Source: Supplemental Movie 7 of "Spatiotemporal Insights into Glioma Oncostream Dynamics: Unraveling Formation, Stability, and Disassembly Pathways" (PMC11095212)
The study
The authors grow mouse high-grade glioma cells on laminin-coated glass-bottom dishes as a model of oncostreams (bundles of aligned, spindle-like cells seen in gliomas), film them by confocal time-lapse, and test how cell density, matrix, adhesion, cytoskeleton and signalling treatments affect them.

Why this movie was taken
It tests the role of myosin II. GFP+ NPA cells (NRAS, shp53, shATRX; from a Sleeping Beauty mouse glioma) were seeded at 2 × 10^5 and left 36 h to self-organise, then given 5 µM p-nitro blebbistatin, a non-phototoxic myosin II ATPase inhibitor, at a dose below the IC50. Green is GFP in the glioma cells; there is no separate marker for myosin, actin or nuclei. Single panel, 20X lens, field about 425 × 425 µm (0.415 µm per pixel), one frame every 1.5 min for about 1 h after treatment; 40 frames. No clock or label is visible in the frames shown. The identification rests on the file caption and frame count; the cytochalasin D movie has the same timing.

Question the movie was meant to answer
Does inhibiting myosin II affect the shape, arrangement or movement of the cells over the hour, and if so how?

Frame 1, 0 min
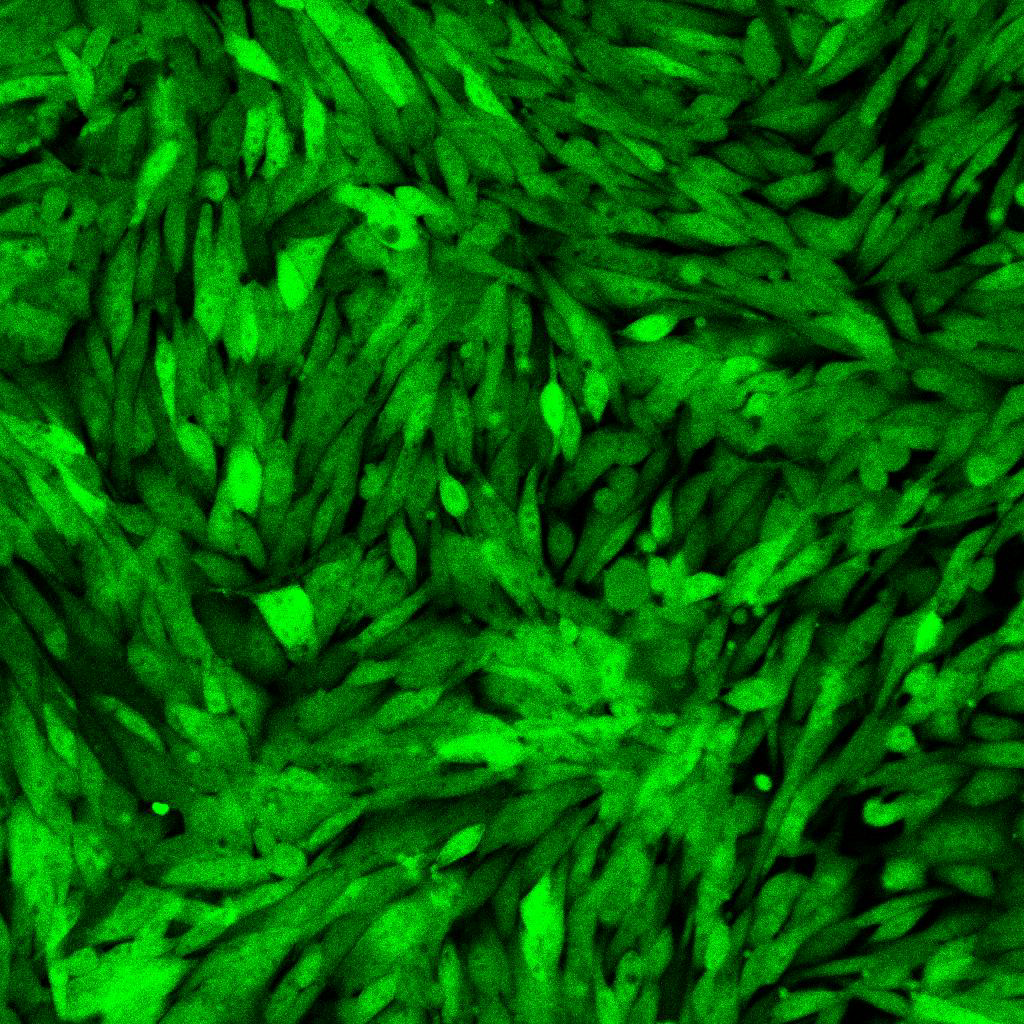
These mouse glioma cells have packed themselves into a nearly confluent sheet of locally aligned bundles, the culture counterpart of oncostreams. Most are spindles lying flank to flank with their neighbours, but the shared direction holds only over patches: streams meet at angles, and broader, polygonal cells sit at some of these junctions. GFP fills each cell body, so it reports shape and position, not myosin or force. Its uneven brightness probably reflects different expression levels, plus cell thickness and overlap.

In motile cells generally, actin polymerisation pushes the front forward, while myosin II pulls on actin filaments to tension the cortex, load adhesions on matrix such as laminin and retract the rear. Crowded elongated cells can also align simply by steric contact, so order need not depend directly on contractility. p-Nitro blebbistatin blocks myosin II's ATPase cycle, holding it in a state that binds actin weakly. If contractility matters here, tails might fail to retract, cells might grow thin and branched, or streams might slow or loosen.

At the start of filming, the spindles are intact and gaps are few. Scattered rounded cells could be dividing, dying or loosely attached. This frame follows drug addition, so it is an early reference rather than an untreated control, and it cannot show motion.

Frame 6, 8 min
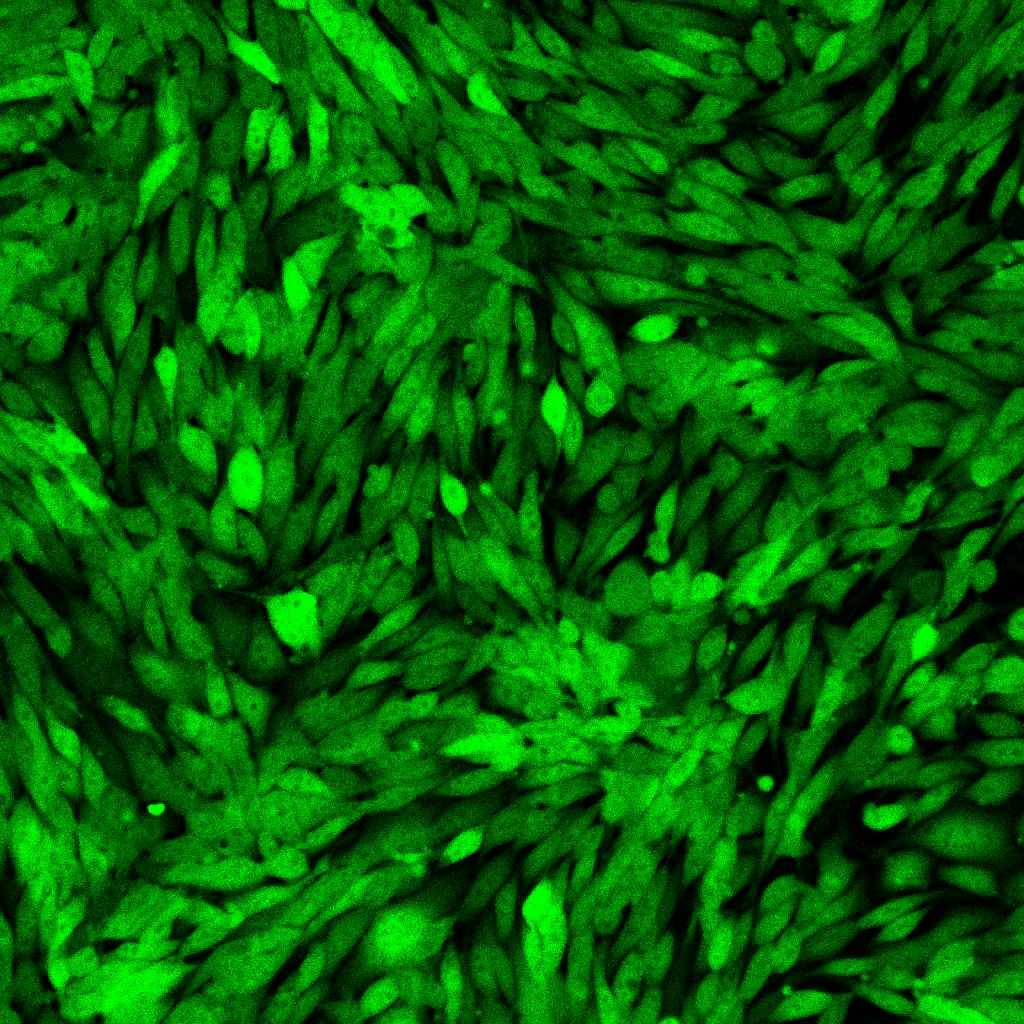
The streams hold their architecture through the first 8 min: bundles keep their directions and most spindles keep their neighbours, with typical displacements of only about 1 µm. Such slow drift is expected in a crowded sheet and does not yet show a myosin effect.

The finer change is in cell outline. Many bodies now look more compact and separately bounded, and dark space between them grows from about 6.5% to 9% of the field. It opens most in the looser streams along the left and lower right, while the broad, overlapping patch near the centre stays densely packed. Partial loss of adhesion or cortical tension could loosen contacts, but a slightly higher optical section would also miss the thin, spread margins, so retraction is only the likelier reading here.

One broad cell in the lower part of the field behaves differently. Rounded, bleb-like bodies appear beside it around 3 min and are gone by 5 min, while its body becomes a brighter, hazy dome. It is probably rounding up or partly detaching; GFP alone cannot separate mitosis, injury or a drug response.

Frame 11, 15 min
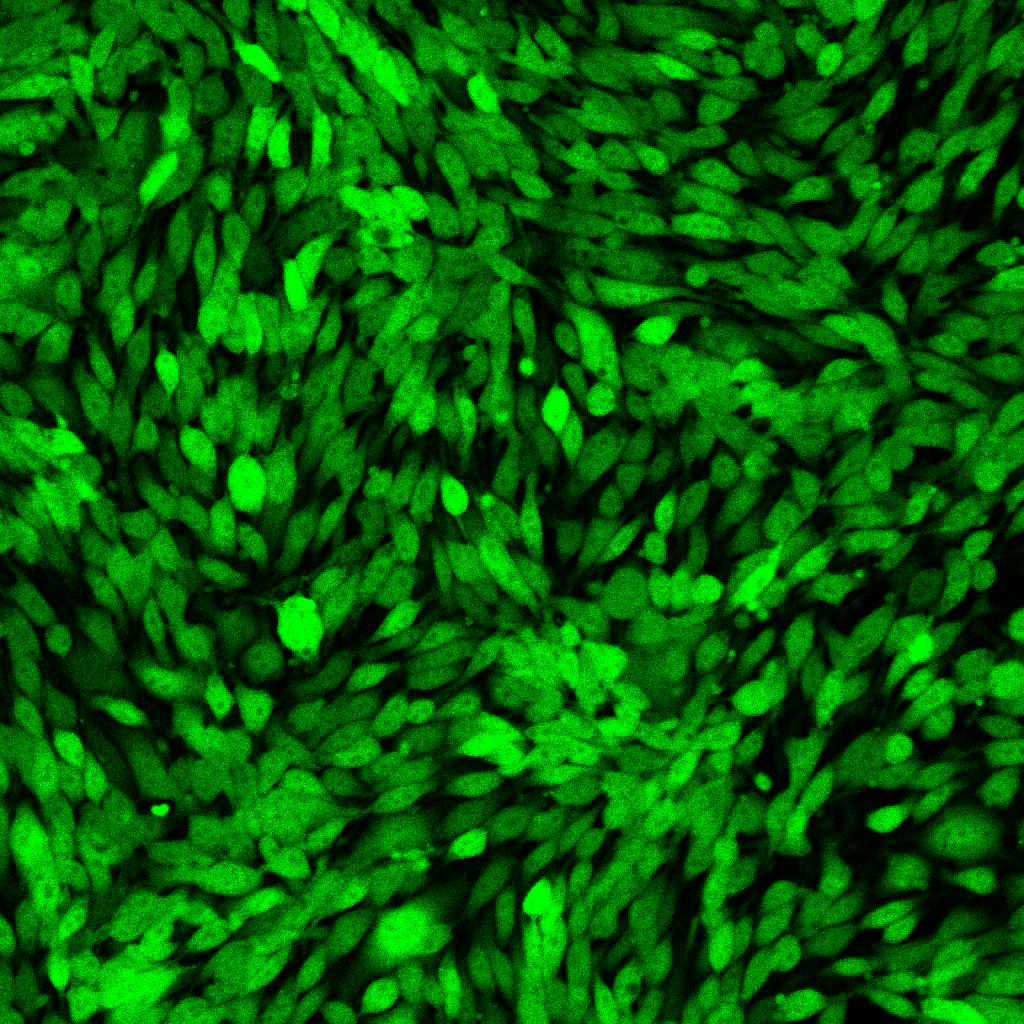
The cells are drawing in their ends: across the sheet their profiles become shorter and more oval, and dark clefts grow from about 9% to 14% of the field. Spindles that touched at 8 min now stand apart, most clearly in the left and right streams. The opening is spread over many minutes and differs in pace between regions, with little neighbour exchange, so the sheet is not flowing apart.

Retraction within the plane explains this best. In the lower-right stream one long spindle necks, pulls away from its neighbour and leaves a blunt end, and faint GFP strands still bridge some clefts. A rising focal plane could add to the effect but would not by itself make cells part in this way. In fibroblasts, blebbistatin dismantles stress fibres and mature focal adhesions and leaves lamellipodia unattached (PMC3396643), so weakened adhesion followed by elastic recoil or residual contraction is plausible; the movie measures neither.

One bright, angular cell left of centre becomes rounder but keeps a thin process, suggesting partial rounding. The hazy dome noted earlier persists without visibly dividing or detaching.

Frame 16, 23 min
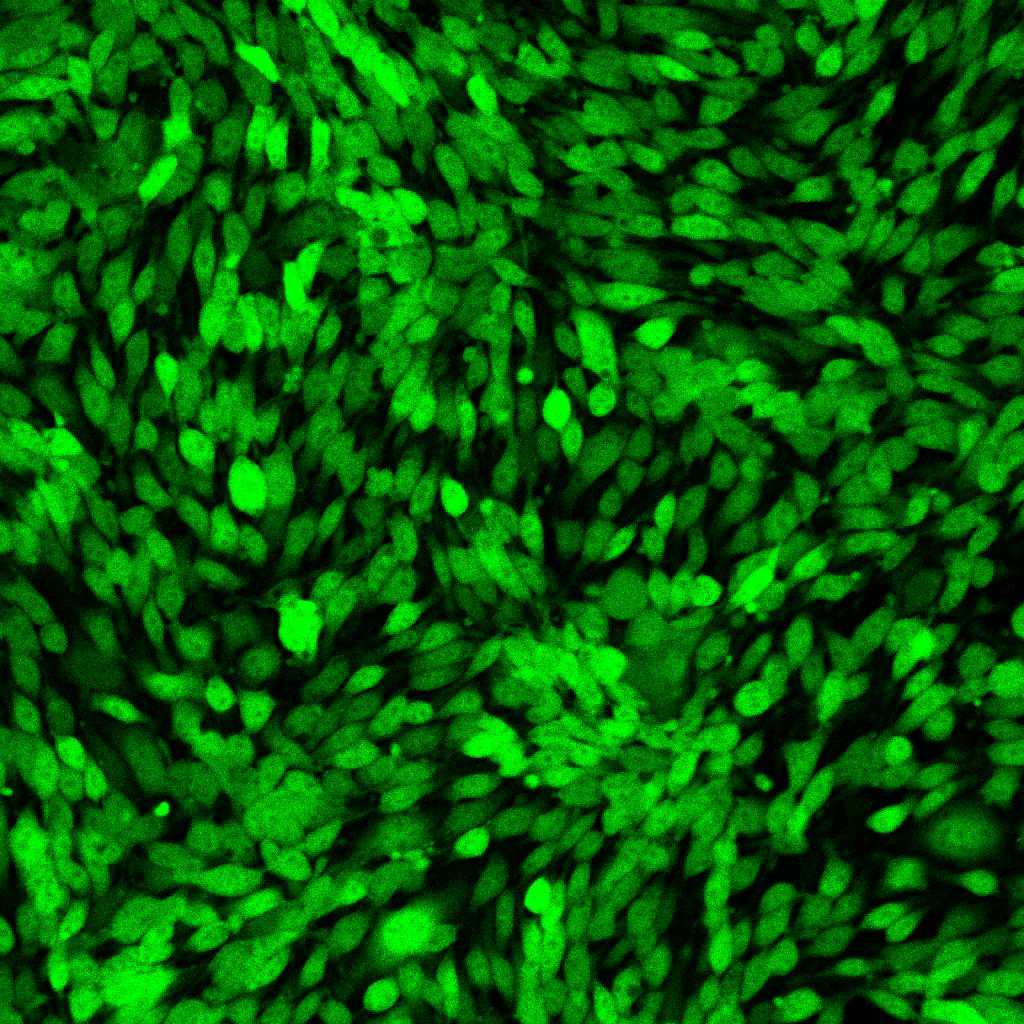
The sheet stays mechanically coherent: streams keep their directions and cells their neighbours, with no collective flow or dispersal. The drift toward shorter, oval profiles continues only slightly, with somewhat more open clefts in the upper-right and lower-left streams, so most of the shape change seen so far came earlier. If myosin II is partly blocked, its loss has not dissolved the alignment within 23 min. Crowding and persistent laminin adhesion could hold these cells in place, although limited inhibition would look the same.

The bright cell left of centre has not gone on to round up. Its body becomes more angular, its lower edge stays ragged, and fine processes reach from its upper side. This weakens my earlier suggestion of progressive rounding; local membrane remodelling or partial attachment fits better. A smaller cell below it loses its pointed ends and becomes compact, probably by withdrawing them, as its neighbours did earlier.

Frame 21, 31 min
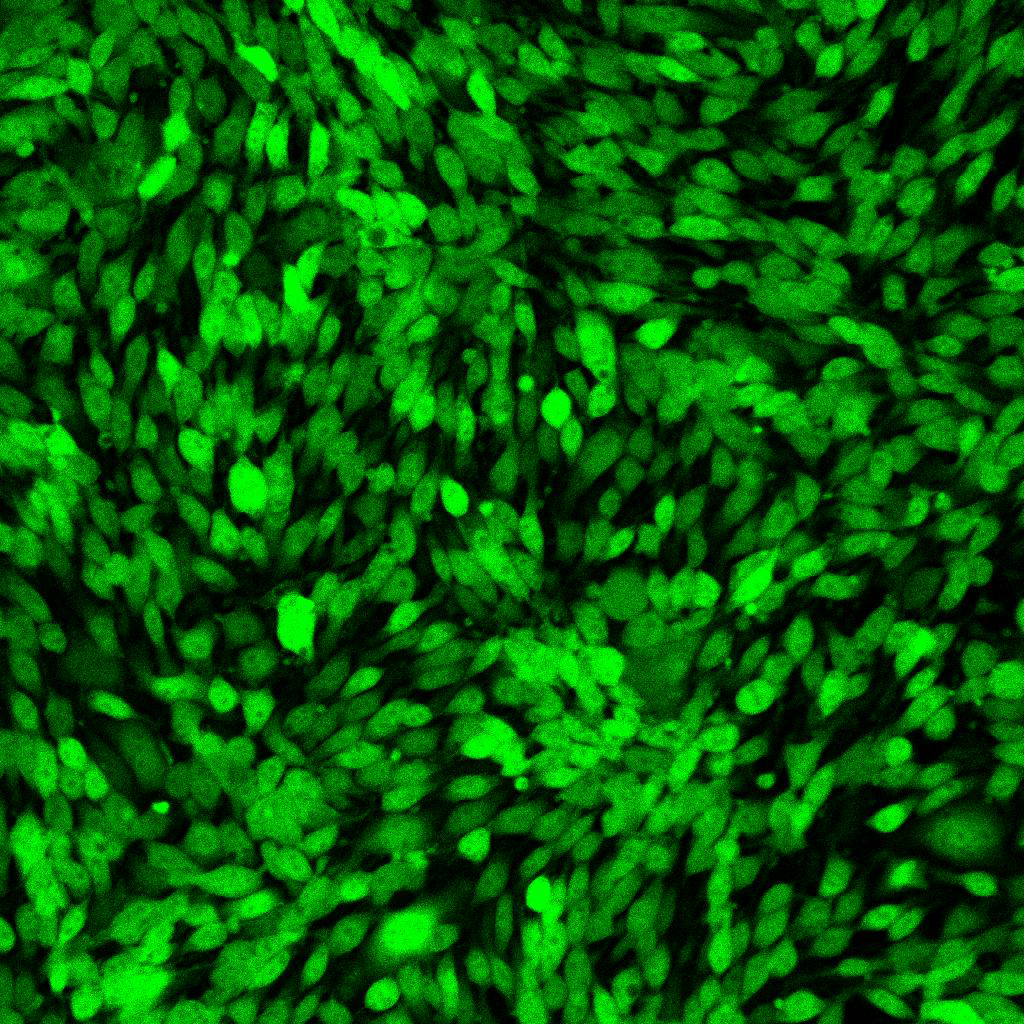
The sheet has reached a near-plateau: over these 8 min the streams keep their directions, cells keep almost all their neighbours, and clefts stay near 17% of the field. The compaction has left a mixture of ovals and spindles, with only about a quarter of measured profiles still at least twice as long as wide. The bodies have shortened, yet faint GFP strands still run through clefts between some of them, mostly along the old stream direction. These are probably thin tails or retraction remnants left attached while the bodies drew in. Incomplete tail withdrawal would suit partial myosin II inhibition, but cells losing adhesion for other reasons could leave the same strands.

Local membrane activity does continue. The bright, ragged cell left of centre becomes a smoother, more compact column, while small protrusions or blebs persist at its lower end and fine processes stay above it. It is probably remodelling its surface or losing some attachment, so partial rounding is again possible, though it neither divides nor leaves. The hazy dome lower in the sheet is unchanged, which makes rapid passage through mitosis less likely.

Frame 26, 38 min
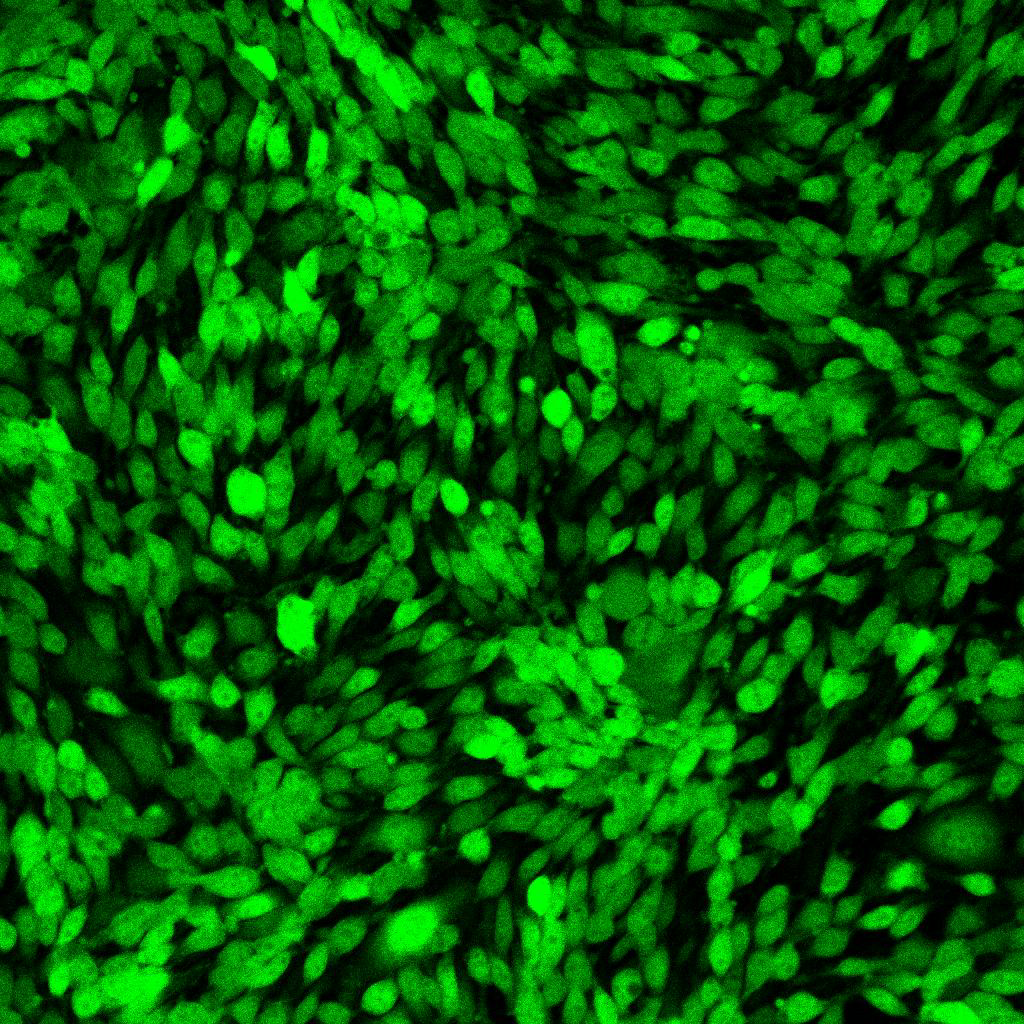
The sheet stays near its plateau: streams and most neighbour relations persist, and the clefts barely widen. The shortened cells have not stretched out again; only about one profile in five is now at least twice as long as wide. With all cells in the drug for over half an hour, crowding, remaining adhesion or low-level myosin activity could each hold this order, and the movie cannot choose between them.

Packing does change locally. In the upper-right stream, several compacted cells draw closer and touch around a small gap, so neighbours that lay side by side begin to form a cluster. Cell-cell adhesion may be gaining over weakened contact with the matrix, though this is a guess.

Beside a bright spindle right of centre, rounded GFP-filled bodies appear faintly at about 32 min, are distinct by 34 min and remain at 38 min. These may be blebs or fragments of a dying cell, or bodies that drifted in from above. Elsewhere, a small round body in the lower left disappears, probably by floating away or leaving focus. The ragged bright cell left of centre narrows at its lower end but stays attached, and the hazy dome persists.

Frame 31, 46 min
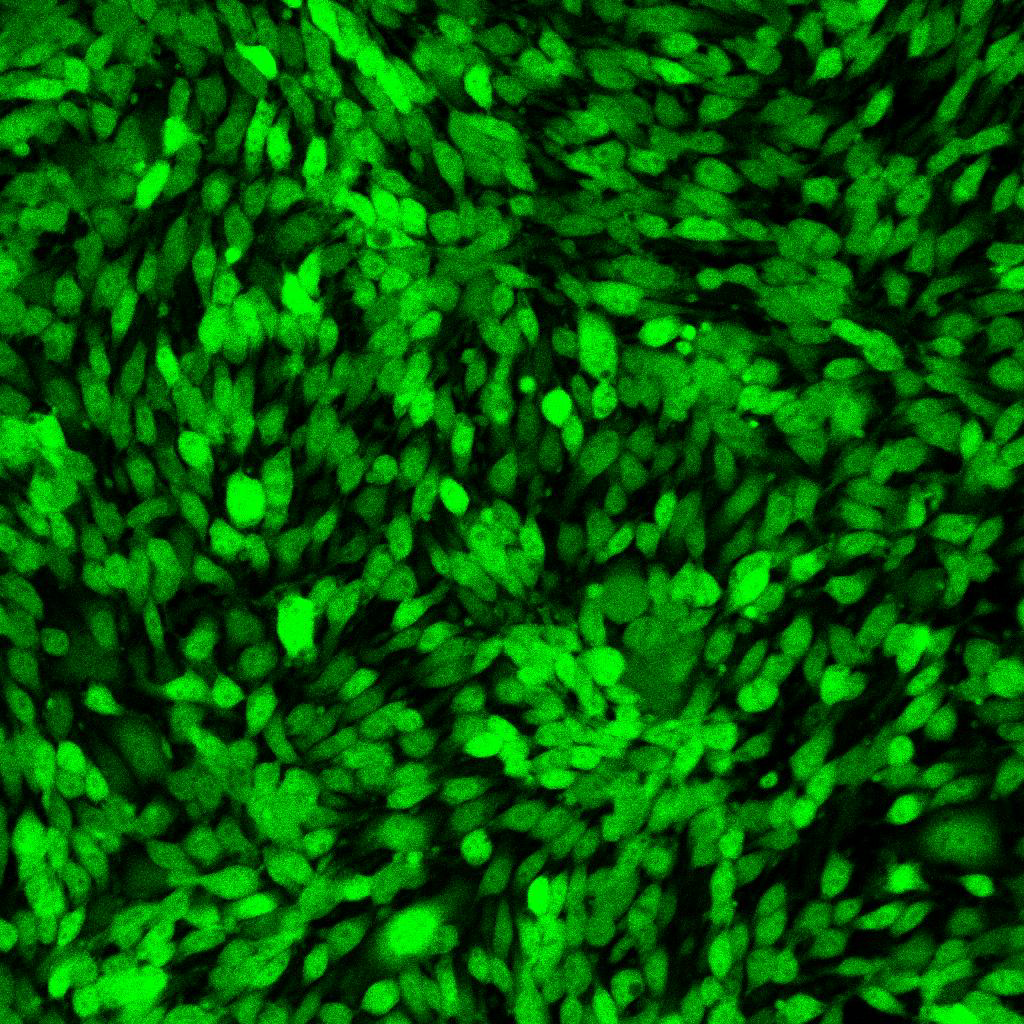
The sheet holds its plateau: streams keep their directions and most neighbours stay together, while the cells remain the mix of ovals and shorter spindles left by the early compaction. This interval gives no sign that myosin II inhibition is further dismantling the alignment, though low-level myosin activity could remain.

In the right-hand stream, a small rounded body about 6 µm across, too small to be a typical whole cell here, lies beside the upper end of a compact cell. By 42 to 43 min a process from that cell bridges to it, and by 46 min the body has dimmed into a curved, hook-like GFP profile. It may be a bleb or fragment still tethered to the cell, changing shape or slipping out of the optical section; GFP cannot show whether its membrane failed.

The rounded bodies beside the bright spindle right of centre persist, and the spindle now touches one of them. Ordinary blebs expand within about 10 to 30 s and retract over 1 to 2 min (PMC4632591), so this persistence favours fragments or stuck rounded bodies, which are poor evidence of residual contractility. The ragged cell left of centre stays columnar and attached, and the hazy dome is unchanged.

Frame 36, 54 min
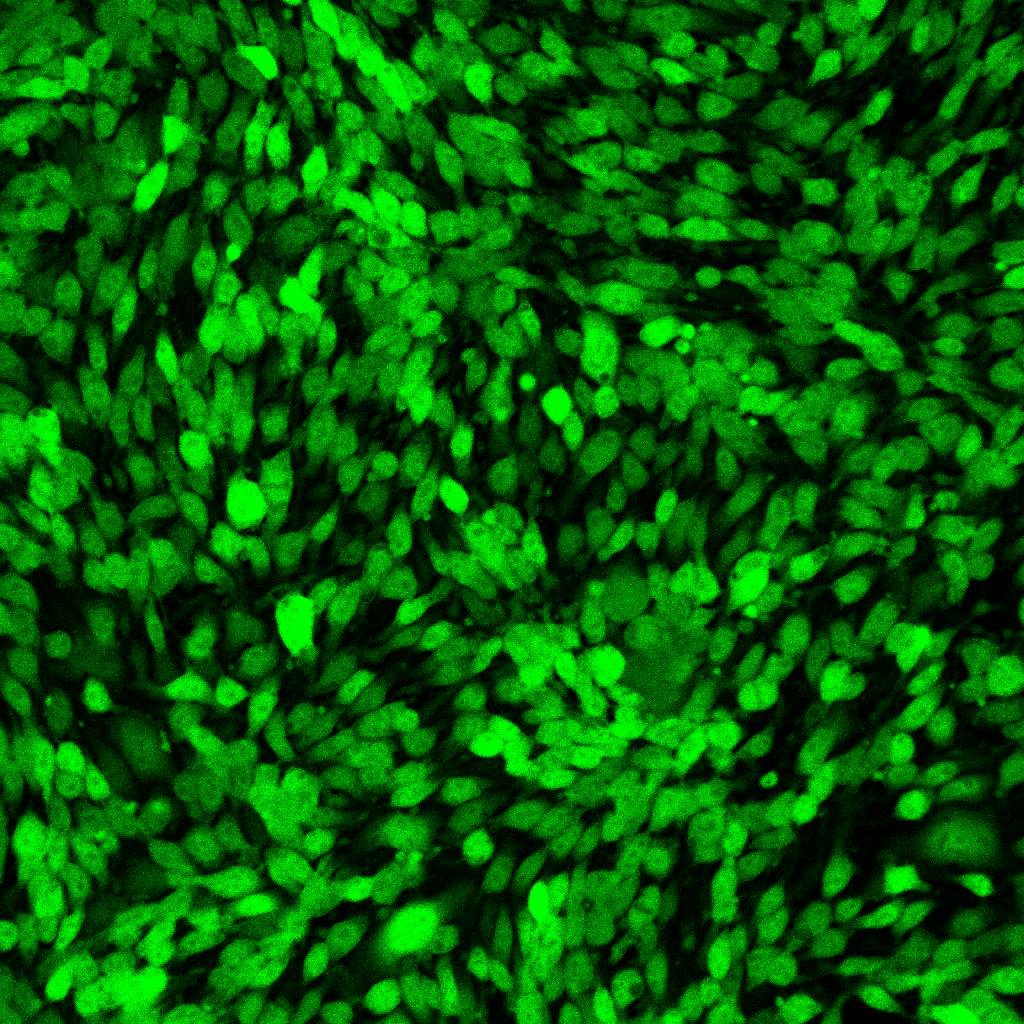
The sheet still holds its plateau: streams keep their directions and cells keep most of their neighbours, with only slight drift. Nearly an hour under the inhibitor has not dissolved the alignment. Crowding and remaining adhesion could maintain it with little myosin II activity, but incomplete inhibition remains equally possible.

Small shape changes continue. In the lower right, a bright, blurred cell gains a crisper, angular outline, and the small cell beside it shows a more pointed end. They may be spreading or settling lower, but a slight focal shift would also bring their edges in, so I would not credit the drug.

The hook-like body in the right-hand stream does not break up. From about 49 min it fills out into a rounded, mottled profile roughly 10 µm wide, with a small bead at its side, as it separates from the neighbouring cell. A swelling fragment or small cell returning to the optical section would fit; collapse is now less likely. The ragged cell left of centre becomes smoother and tapers below but stays attached. The bodies beside the bright spindle and the hazy dome persist.

